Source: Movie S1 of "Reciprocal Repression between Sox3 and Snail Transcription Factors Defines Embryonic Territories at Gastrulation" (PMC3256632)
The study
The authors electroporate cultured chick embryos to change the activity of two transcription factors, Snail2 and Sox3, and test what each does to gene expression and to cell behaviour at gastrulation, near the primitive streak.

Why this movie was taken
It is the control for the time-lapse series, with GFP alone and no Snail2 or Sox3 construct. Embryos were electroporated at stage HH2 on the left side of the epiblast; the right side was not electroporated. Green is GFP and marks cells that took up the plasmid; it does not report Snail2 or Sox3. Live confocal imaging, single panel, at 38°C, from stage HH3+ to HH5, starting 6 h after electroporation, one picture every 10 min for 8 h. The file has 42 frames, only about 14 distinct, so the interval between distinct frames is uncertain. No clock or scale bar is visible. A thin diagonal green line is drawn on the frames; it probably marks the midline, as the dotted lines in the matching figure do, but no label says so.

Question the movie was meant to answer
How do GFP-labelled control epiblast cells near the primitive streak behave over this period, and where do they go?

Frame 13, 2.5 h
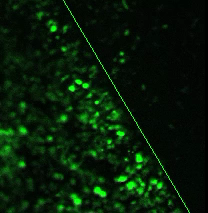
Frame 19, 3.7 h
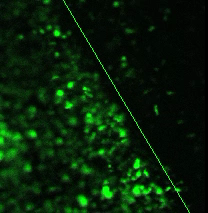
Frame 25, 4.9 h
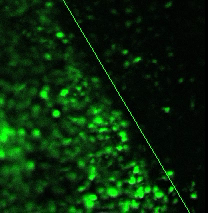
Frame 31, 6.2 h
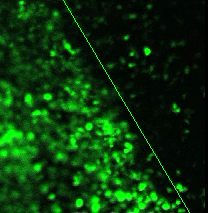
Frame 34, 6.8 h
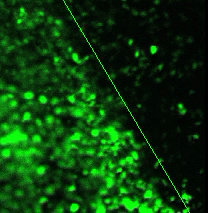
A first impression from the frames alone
A label-poor axial corridor of about three cell diameters persists while cells slide along its edge. From about 2.5 h a bright cell or pair at the medial edge of the band stays about three cell diameters short of the line to at least 7.4 h, even though it later slides several cell diameters along the line. The strip beyond it stays poor in labelled cells despite continued medial supply, while labelled cells lie on its far side. The cells may stop at a real midline structure, such as streak or axial tissue made of cells that entered before labelling. Arriving cells may also leave the plane at the edge. The simplest rival is that the true midline is the band edge and the line is offset.

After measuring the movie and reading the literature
Dark strip: mostly edge of unlabelled half
In one control chick embryo labelled cells stop about two cell widths short of the drawn midline and at least one slides along that edge, but the strip beyond is no emptier than the rest of the unlabelled side, so it is most simply the start of that unlabelled half.

Two tests that would settle this cannot be run: there is no brightfield or streak marker after the first time point, and no depth. What follows concerns one control embryo.

The first reader saw labelled cells halt about three cells short of the drawn line, slide along it, and leave an empty corridor. The halt is real. The band edge lies 7 px from the line at frame 13 and 10-12 px from frame 19 to 40, about two cells, and runs parallel to the line from frame 10 to 31. A looser edge definition gives two to four cells, with cells reaching the line near the bottom until frame 31. Sliding is shown for one of three author tracks I overlaid: the blue cell stays 18-26 px from the line while travelling about 66 px. The other two turn back about 28-30 px short and leave laterally. The blue track is already plotted in Figure 4C.

The strip as a whole is not special. It is far poorer than the band, but poorer than the rest of the unelectroporated side in 0 of 10 pictures, and it fills with time. That is one step from a labelled to an unlabelled half.

One measurement speaks against this. A narrower gap at mid level has no bright spots in 7 of 7 pictures where about 5 were expected. I chose that window after seeing the data, the same cells recur between pictures, the effect goes at a lower threshold, two windows of equal width on the far side are also empty, and the gap holds cells at the low level. Bright test spots are detected there, so the bright absence is not a detection failure; dim ones are under-detected.

I also withdraw an argument. I had held that the authors' other line, in Movie S2, fits better, because it matches the brightfield streak by eye. But labelled cells lie beyond that line in 14 of 14 pictures. The two lines disagree, so neither is a precise ruler, but an offset of this one is not shown.

Four of four other raw movies, all of perturbed embryos, have a sharp medial edge. Only the late Snail2 film has a clear gap with many labelled cells beyond.

My reading, about 0.6: the strip is the border of the unlabelled half at or near the streak. That lateral cells keep to their side is reported (PMC11831138). A true axial strip stays possible, about 0.2; a new exclusion zone, about 0.1. The cause is untested.

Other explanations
A. A real narrow axial strip of unlabelled streak tissue, about 0.2. For: 0 bright spots at -10 to -2 in 7 of 7 mid-level pictures; edge parallel to the line; in the late Snail2 movie the far-side cells begin about 20-25 px beyond the edge string (frame 110). Against: lost at the lower threshold; other far-side windows are as empty; not present at the low level; strip fills later; 1 of 4 other raw movies only.

B. Arriving cells leave the focal plane at the edge, about 0.1 as the main cause. For: 2 of 3 overlaid tracks turn back 28-30 px short of the line and disperse laterally. Against: it would not by itself empty only one side of an axis. No z data.

C. Midline cell death or a matrix barrier, about 0.05. Suggested only by the title of Maya-Ramos and Mikawa 2020 (cited). Untested here.

D. Display artefact, about 0.05. Saturation is 0.1-0.5% when the gap appears and bright inserted spots are detected there 366-400 of 420 times. Dim spots beside the bright band are under-detected.

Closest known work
Nearest paper opened: PMC11831138 (passages). It states that lateral-to-medial epiblast movements show side-identity (ipsilaterality) along the streak after HH3 and depend on midline structures, citing Maya-Ramos and Mikawa 2020. Same: labelled cells mostly keep to their side. Differs: the passages do not describe a label-poor strip or sliding along its edge. What is left as new: only the narrow mid-level gap, one embryo, not established.

PMC3256632 (source, opened): plots the sliding cell; does not discuss the strip.

PMC4029171 (passages): stable streak with changing cells; convergence and ingression at the anterior streak slow or cease after stage 4. Compatible with late sliding.

PMC7017582 (tried, not in the open collection): unread.

PMC11087055 and PMC12975908 (keyword passages): nothing on a strip.

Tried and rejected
Movie S2's line as the better midline: rejected, labelled cells lie beyond it in 14 of 14 pictures. PIV for the convergence axis: unusable. Automatic edge fits in other movies: good for Snail2 (11-15 of 15 rows), poor for Sox3 and Sox3+Snail2, judged by eye; DN-Sox3 by eye only. Strip emptier than far side: 0 of 10 pictures. Narrow mid-level gap: positive at one threshold, not the other, and not unique. Figure 4B dots onto the film: too imprecise. Five literature searches: no report of such a strip found.

